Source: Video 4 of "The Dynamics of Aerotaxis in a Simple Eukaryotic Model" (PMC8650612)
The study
The authors ask whether Dictyostelium discoideum amoebae sense differences in oxygen and how their movement is affected. They cover a spot of cells with glass coverslips, which restricts oxygen supply and sets up an oxygen gradient, and film the cells; uncovered spots are the controls.

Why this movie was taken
Most of the work uses growing cells; this movie tests cells already developing. Wild-type AX2 cells (50,000 in a 10 µl drop) were starved in phosphate buffer in a 24-well plate for about 7 h, until aggregates had formed, then covered with two 14 mm coverslips. This is the covered (confined) condition. Single panel, transmitted light, 5x objective, no fluorescent marker. The large grey clumps with arms in the first frame are multicellular aggregates; small dots are likely single cells or small groups. The printed clock runs from 00:00 to 03:11 (read as h:min since confinement, about 1 min per frame). No scale bar; which side of the frame faces the spot's centre or edge is not stated.

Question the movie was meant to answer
What do already formed aggregates and their cells do over about 3 h of confinement?

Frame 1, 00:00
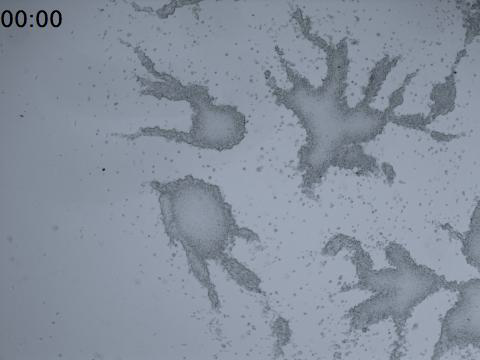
Starved AX2 amoebae have here crossed from solitary to collective life, forming aggregates that are still drawing in their streams. In Dictyostelium generally, starving cells relay pulses of cAMP outward, crawl up each passing wave and stick to one another head to tail. The streams they form feed a mound, which later sorts its prestalk and prespore cells, makes a tip and becomes a slug or fruiting body. This frame catches late streaming to early mound stage: broad, compact centres carry tapering arms of packed cells, and some arm segments already lie detached. The ragged margins suggest loosely held cells at the surface, and the many scattered dots are probably amoebae that have not joined. No centre shows a tip. The paler interiors are probably thicker cell masses, perhaps pressed by the glass.

The coverslips now limit oxygen resupply while every cell keeps respiring, so oxygen should fall beneath them, probably fastest within and around these dense masses. The test is whether cAMP signalling and adhesion keep the aggregates together and developing, or whether low oxygen, or confinement itself, halts development or makes cells leave. A single frame shows neither movement nor oxygen level, so this is the baseline.

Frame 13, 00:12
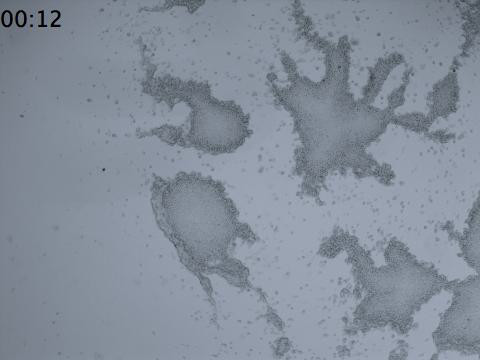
The aggregates now spread outward even as their arms shorten, and their surfaces begin to loosen. The oval aggregate's body widens by nearly a fifth in these twelve minutes, on opposite sides at once, and the aggregate below the star fills the notches between its lobes. In the aggregate above the oval, the paired upper arms merge into a single stump, and the lower arm shrinks toward the centre, leaving wispy trails of cells. Inward streaming can explain the shortening arms and may add some bulk, but a body that broadens on several sides is more simply a thick mass flattening. Probably the glass presses it, or its cells lose the cohesion that kept it compact.

Over the same minutes, smooth stream edges turn coarse and knobbly almost everywhere, so individual cells or small groups now stand out at the margins. Probably these cells are losing their head-to-tail alignment or weakening their contacts, through falling oxygen, compression or disturbed cAMP relay; a small focus shift could exaggerate the texture. No aggregate has scattered or formed a tip, and oxygen's role remains untested here.

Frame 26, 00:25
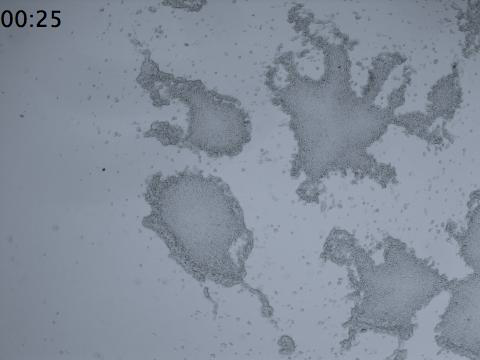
The aggregates keep spreading into broader, flatter bodies while the stream cells stop moving as orderly files: they loop, bunch and break into groups. The oval aggregate is now nearly a third wider than at the start, and the same evenly grained texture replaces part of its dense rim. Its side arm swings down and joins the lower arm between about 00:18 and 00:23, trapping a pocket that is soon nearly free of cells. The lower arm then merges into the body, while its thin outer tails are cut off as separate strands. Some stream cells are therefore still incorporated as others are lost.

Elsewhere, arm tips of the star-shaped aggregate and of the one below it open into rings or rounded clumps. Probably these cells still adhere to their neighbours but have lost a single inward direction, as if the central cAMP signal were weak or small local centres competed with it.

The core centres keep their places and none forms a tip. Spreading on several sides suggests pressing by the glass or a general loss of compaction, whereas the disorder is strongest in arms and rims; this does not separate low oxygen from compression.

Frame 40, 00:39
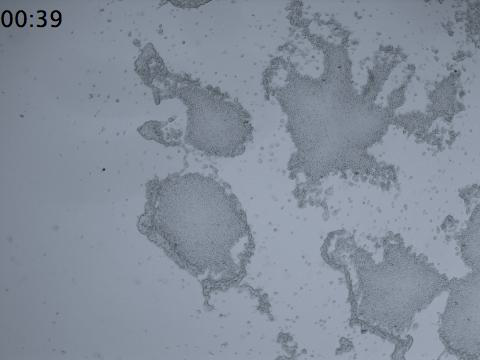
The balance now tips from drawing cells in to letting them go: coherent groups begin to peel away from the aggregates. On the aggregate above the oval, the lower stump pushes a smooth, pointed front outward, and its neck thins to scattered cells by 00:39. These cells still stick together and move as a unit, so this is not simple crumbling.

A similar separation starts in the rims. The oval aggregate, by now over 40% wider than at the start, has its outer cells gathering into a band, with gaps opening behind it at the lower end after about 00:34. The aggregate beneath the star develops a smooth strand along its side facing the oval. A thin strand of cells also comes to bridge the two aggregates on the emptier side. The star's arm ends and its outlying clump instead break into knobbly groups.

Probably the rim cells keep adhesion and motility but now respond to an outward cue, which could be oxygen. Flattening can account for the bodies widening, but poorly explains a narrow, advancing front or a gap opening behind a band. The core centres stay where they were.

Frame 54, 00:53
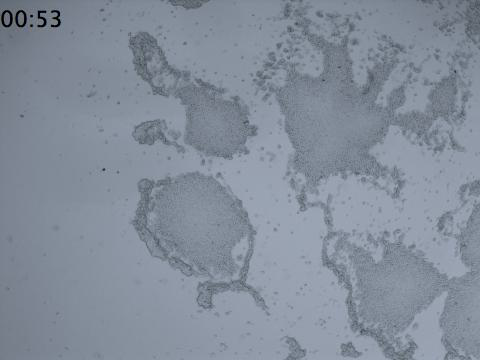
The aggregates are now coming apart in two ways, depending on where the cells sit. Facing the emptier ground, rim cells gather into cohesive bands and cords. On the oval aggregate's outermost flank the band's outer edge holds nearly still from about 00:46 while its cells pack together, so the gap opens behind them; on the lower flank the band does advance. The upper aggregate's arm becomes a loop of cells around a paler, thinned interior. Around the star's upper arms, by contrast, the looped ends break into many separate small groups from about 00:46, so contacts fail there without a common direction.

Cords also link up: cells from the star's lower arm reach the strand beside the aggregate below by about 00:51, making one continuous cord. Adhesion and motility therefore persist in these cells. An outward bias on the emptier side fits a common cue, possibly higher oxygen, but where the coverslip edge lies is unknown, and compaction of a band alone does not show migration.

The earlier strand between the two aggregates broke by about 00:44. The lower stump's pointed front has blunted yet still creeps outward as its neck thins, a better sign of directed movement. The cores stay dense.

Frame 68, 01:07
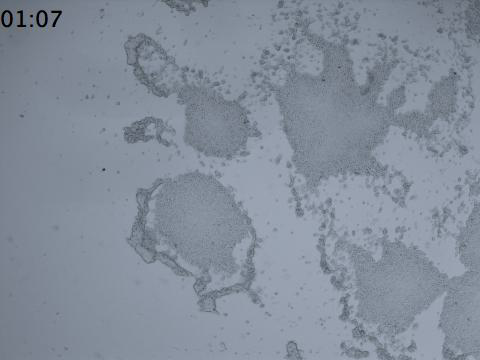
The aggregates' split into two behaviours now sharpens: rim cells facing the emptier ground stay joined and move off together, while cords on the inner side lose their cohesion. The oval aggregate's band detaches farther toward its upper end by about 01:00 and joins the lower cord, so a nearly continuous belt runs around that flank, though it soon thins between segments. From about 01:02 the belt's outermost edge, still until then, pushes out smooth lobes, as expected of a cohesive group crawling rather than cells falling away. The lower stump keeps advancing while its rear thins.

Meanwhile, the cord between the star and the aggregate below breaks into clumps by about 01:05, and the oval's inner-side cord turns knobbly. Small groups also multiply around the star. Probably adhesion or coordinated signalling fails sooner there, perhaps because oxygen is lower, but unequal compression could contribute. The oval core has nearly stopped widening, so flattening alone no longer explains the outward movement; cells are now being lost mainly from rims and arms.

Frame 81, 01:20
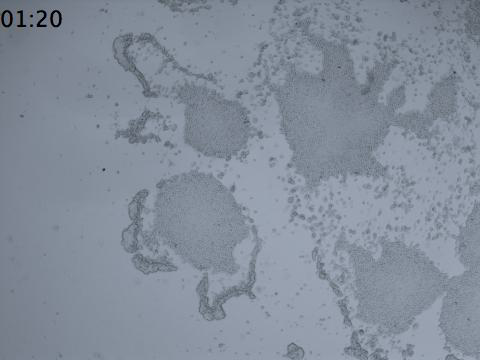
The detached rim cells now behave as small independent collectives, pulling the belt apart as they move outward. The oval aggregate's belt loses its link to the lower cord by about 01:09, and its upper end comes free by about 01:16. By 01:20 it is three smooth-edged masses, so the continuous belt was transient. Probably cells within each lobe adhere and crawl together, while advancing fronts stretch and thin the links between them. Squeezing alone would not readily produce this.

The upper aggregate's arm shows the same polarity: cells gather in a thickened crescent at its outer front, leaving a hollowed interior and thin flanks. The neighbouring stump instead frays, so outward movement does not guarantee cohesion.

Small groups now fill the ground between the star and the aggregate below, yet the strand facing the oval has drawn back into smooth segments farther out. Loss of cohesion on the inner side, as I described it, is therefore neither uniform nor irreversible. The cores hold; an oxygen cue remains plausible but unproven.

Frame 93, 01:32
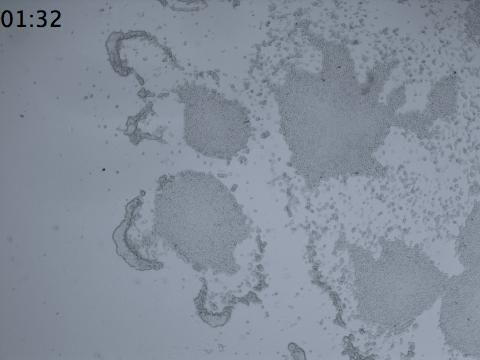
The escaping cells are regrouping into cohesive, outward-facing crescents. The oval aggregate's three masses fuse between about 01:22 and 01:26 into one arc, so the break-up I described at 01:20 was temporary. The arc then pushes out a broad, smooth front with a denser ridge behind it, leaving loose cells between itself and the core. Probably the lobes still adhere on contact and share a direction, so fusion and advance reinforce each other. This fits a common outward cue such as oxygen, but mutual attraction by cAMP could also rejoin them.

The lower cord polarises too: its outer end broadens into a smooth crescent while its inner-side limb crumbles into knobbly groups by 01:32. The upper arm's crescent advances and its flanks thin and break, nearly freeing it from its aggregate. The frayed stump regains smooth edges without moving outward, so cohesion and directed movement are separable. Between the star and the aggregate below, clumps give way to smaller, more evenly spread groups. The cores persist.

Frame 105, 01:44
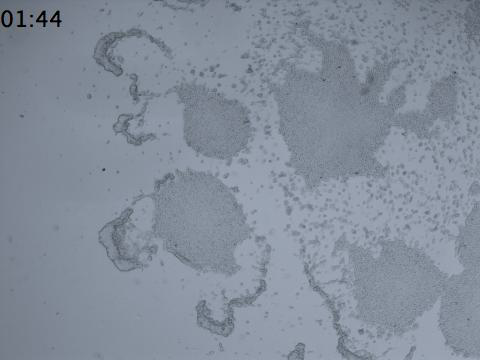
The escaping cells are re-forming continuous fronts, including on the inner side, where I had stressed lost cohesion. The oval aggregate's knobbly inner limb gathers into a smooth cord by about 01:42. Scattered groups beside the aggregate below the star likewise line up into a long cord, with fine wisps trailing behind it. Adhesion there was therefore not permanently lost. Cells probably rejoin where their paths converge, through a shared cue or mutual cAMP attraction.

The oval's arc keeps advancing, with a thin leading sheet ahead of its dense ridge and loose cells left behind. The upper crescent also advances, now separated from its aggregate. The stump, stationary at 01:32, now moves outward as a curved front. A dense band along the oval core's lower flank sharpens from about 01:38, possibly preparing a second release.

In confined growing Dictyostelium, dense fronts move outward along oxygen gradients made by their own respiration; a similar process could operate here. The cores persist.

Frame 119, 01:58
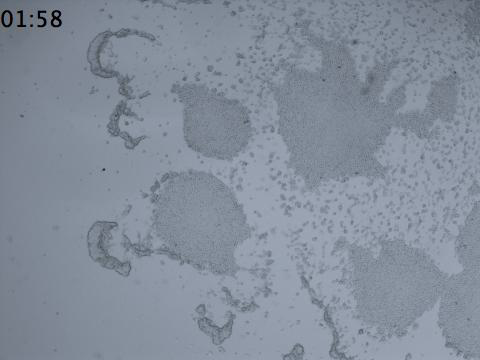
The oval aggregate is now shedding a second set of cells behind the first, as I guessed at 01:44. The dense band on its lower flank turns from a smooth edge into a beaded cord, and by about 01:58 its outer end meets the cells trailing the arc. On the upper flank the rim breaks into small clumps. Release therefore seems to happen in rounds from the surface, perhaps as newly exposed rim cells meet the same cue.

The first arc keeps advancing, and its irregular front tightens into a compact, smooth crescent whose ends curl back. The upper crescent and the stump's curved front move the same way, which strengthens the case for a shared cue, though not specifically for oxygen. A crescent could form if cells at the front adhere and outpace the sides.

The whole lower cord, crescent included, turns knobbly by about 01:49. The inner limb then breaks away by about 01:55, so its recovery was brief, whereas the crescent becomes smooth again within minutes. Knobbly margins therefore mark a reversible state of a group rather than a step toward its dispersal. The cores remain dense and tipless.

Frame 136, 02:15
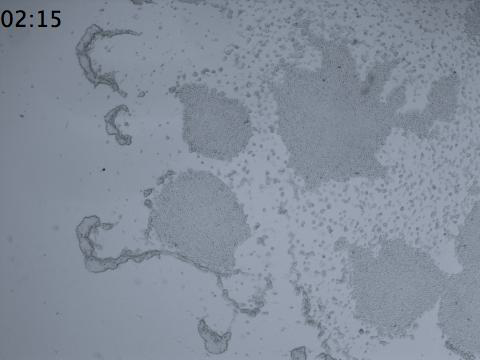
The oval aggregate's second wave of rim cells now joins the first. The beaded cord on its lower flank smooths by about 02:04 and extends outward while the arc turns back toward it. By about 02:09 to 02:12 they meet, leaving one continuous cord from core to front. Cells there still adhere and probably follow one another, as in a stream, but leading away from the core. A shared outward cue could drive this; cAMP relayed from the arc could also recruit followers.

The arc and the upper crescent advance at similar rates, while the lower crescent moves in a different direction, so the cue may be radial rather than uniform. The stump's front touches the upper crescent, parts from it by 02:12 and barely advances, perhaps because it holds fewer cells.

The lower cord's inner limb reassembles and links to the core's flank, while the long cord beside the aggregate below the star turns knobbly and frays at its lower end by 02:15. Cohesion thus remains reversible. Small groups keep budding from the oval's upper flank, but the cores persist without tips.

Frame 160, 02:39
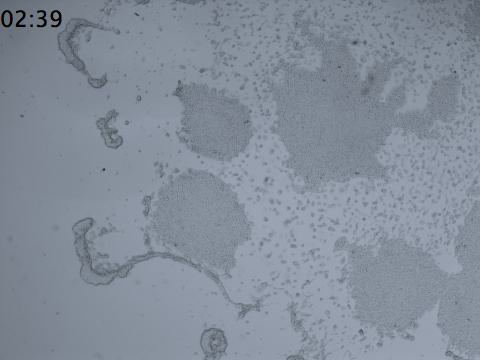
The escaped groups now diverge: some keep an outward polarity while others lose it. The upper crescent advances at its earlier pace, its trailing lower end rounding into a small hook. The oval aggregate's arc, which had kept pace until 02:15, stops advancing along its leading side by about 02:24. Its upper limb turns knobbly as it halts and smooths again by about 02:35, while the lower bend begins to push out instead. The stump's front also moves outward until about 02:32, then turns knobbly and stalls.

The lower crescent closes into a ring by about 02:27 and then barely travels. Probably its cells still adhere but no longer share a leading side. Rings also form from escaped groups in the study's longer movie of starved, covered cells; in mounds, Dictyostelium cells circulate (PMC9623536), though no rotation is resolvable here. If oxygen guides the groups, the local gradient may have weakened.

The oval's lower cord smooths and lifts off the core, remaining joined to the arc while its inner end frays, so the second release completes there. On the upper flank, shed groups link by 02:19 but separate again by 02:27. The grain inside the cores now rearranges more slowly than at 01:00, so core cells are probably losing mobility. The cores remain tipless.

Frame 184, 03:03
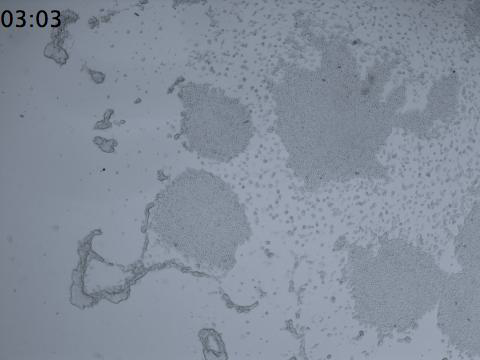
The oval aggregate's escaped cells now advance in a new direction: the arc's former leading side stays where it stopped, while its lower bend pushes out a broad, thin sheet. The arc's upper end draws down, and strands cross its concave side and nearly close it into a loop by 03:03. Polarity has therefore not faded but moved to another part of the front, probably because cells adhere on contact while neighbouring stretches pull in different directions.

Behind it, the cord turns beaded from about 02:51 and by 02:59 parts near the core except for a thin thread, stranding its inner end as a short crescent. Meanwhile, groups from the upper flank line up along the core and join the cord, consistent with a third release, perhaps drawn by cAMP or a shared outward cue.

The upper crescent sheds its hook by 02:43. The hook stays behind, while the main mass compacts and advances until about 02:56, then also stops gaining ground and begins to fold. The stump splits in two, and the ring elongates without travelling far. Small groups lost direction first, but a large one can stall too. The cores remain dense and tipless.

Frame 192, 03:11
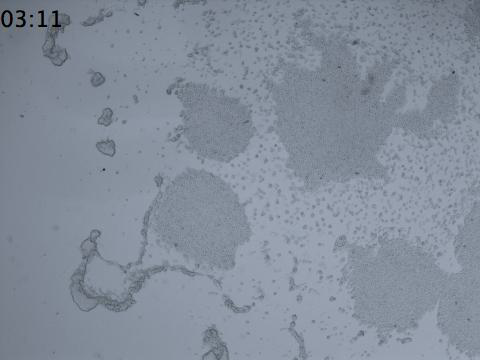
The escaped groups keep switching between smooth and knobbly states as the movie ends. On the oval aggregate's arc, the sheet's outermost lobe turns knobbly by about 03:05 and is smooth again within minutes, while the neighbouring lobe, smooth at 03:03, is beaded by 03:11 and the upper end swells into a rounded lobe. Probably cells along one front align and loosen independently, since the changes do not run together.

The upper-flank groups fuse into a cord that extends along the core to a small outlying group, supporting a third release. The stranded crescent is briefly tied to the main cord by a thread, then is separate again by 03:11. The hook and stump pieces round up and barely travel, the upper crescent folds into a lobed clump without advancing, and the ring opens into a lopsided clump cut by the field edge.

Over three hours, cores flattened and persisted while their surfaces exported motile collectives toward emptier ground. This fits oxygen-guided escape, but cAMP and compression remain possible. Missing tips need not reflect the coverslips: submerged cells under ordinary air stop at loose aggregates, and high oxygen lets them go on (PMC3515798), so oxygen could already have been limiting.

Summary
Starved Dictyostelium amoebae build aggregates by relaying cAMP and adhering in streams; under the coverslips, their respiration probably lowers oxygen locally. At 00:00 the aggregates still had tapering arms. By 00:39 they had spread into broader, flatter bodies, the oval one over 40% wider, while arms shortened or broke up, margins turned knobbly and rims began to separate. From about 01:02, bands of rim cells facing the emptier ground advanced, broke, fused and became outward-facing crescents by 01:32. Among the inner aggregates, arms and rims mostly broke into small groups, which filled the ground between the star and the aggregate below by about 01:20, although some briefly rejoined as cords. The oval aggregate released a second set of cells from about 01:58, linked to the first by 02:15, and probably a third by 03:11. Its arc stopped along its leading side by about 02:24 and pushed out at its lower bend instead; small escaped groups stalled or rounded up, and the upper crescent stopped advancing by about 02:56. The cores kept their places and made no tips. Adhesion and motility therefore survived in escaping cells, while development did not visibly progress.

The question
Over about three hours of confinement, aggregates neither dispersed completely nor visibly progressed: their cores flattened, then stayed put, while arms and rims lost cells. On the emptier side these cells moved away as cohesive, changing collectives (01:07, 01:32, 02:15, 03:11); elsewhere they mostly became scattered small groups (01:20 onward). The movie answers clearly what happens to the aggregates' visible form, but only partly what the cells do, because single cells are not tracked. It does not answer why. Outward escape fits oxygen guidance, as in covered growing cells, which follow a self-made oxygen gradient (PMC8378850). Here oxygen is unmeasured, the coverslip edge is unidentified and no uncovered control is shown, so compression, cAMP and crowding remain possible. The early widening in particular could be pressing by the glass.

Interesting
First, the cores come close to freezing. The oval's outline spreads for about 50 minutes and then holds, the star keeps its lobes and notches, and the grain inside all four cores rearranges less and less, while the small groups between them keep moving. Core cells may be quiescent through low oxygen or trapped by the glass; I am confident of the slowing, not the cause. Tracking sparsely labelled cells beneath an oxygen-sensing film, then restoring oxygen without lifting the glass, would separate these.

Second, dispersal takes two forms. Cohesive fronts moved steadily toward emptier ground, the oval's arc covering about half the oval's width between 01:02 and 02:26, whereas small groups between aggregates wandered locally with little common direction. Their spacing is no more regular than chance placement of groups that size, so no mutual repulsion need be assumed. Local oxygen or adhesion may set the form; adhesion reporters and imposed oxygen gradients could test it.

Third, polarity is lost and moved. The hook, stump pieces and ring stalled, but so did the arc's leading side and finally the upper crescent, so small size cannot be the only reason. Groups also passed between smooth and knobbly states within minutes, out of step with one another, which argues against one field-wide rhythm. In the study's longer movie of starved, covered cells, a migrating band likewise breaks into crescents and rings, so these forms do not require a prior aggregate. Gradient loss or local cAMP signalling could halt them; cutting crescents into known sizes while imaging a cAMP reporter would test it.

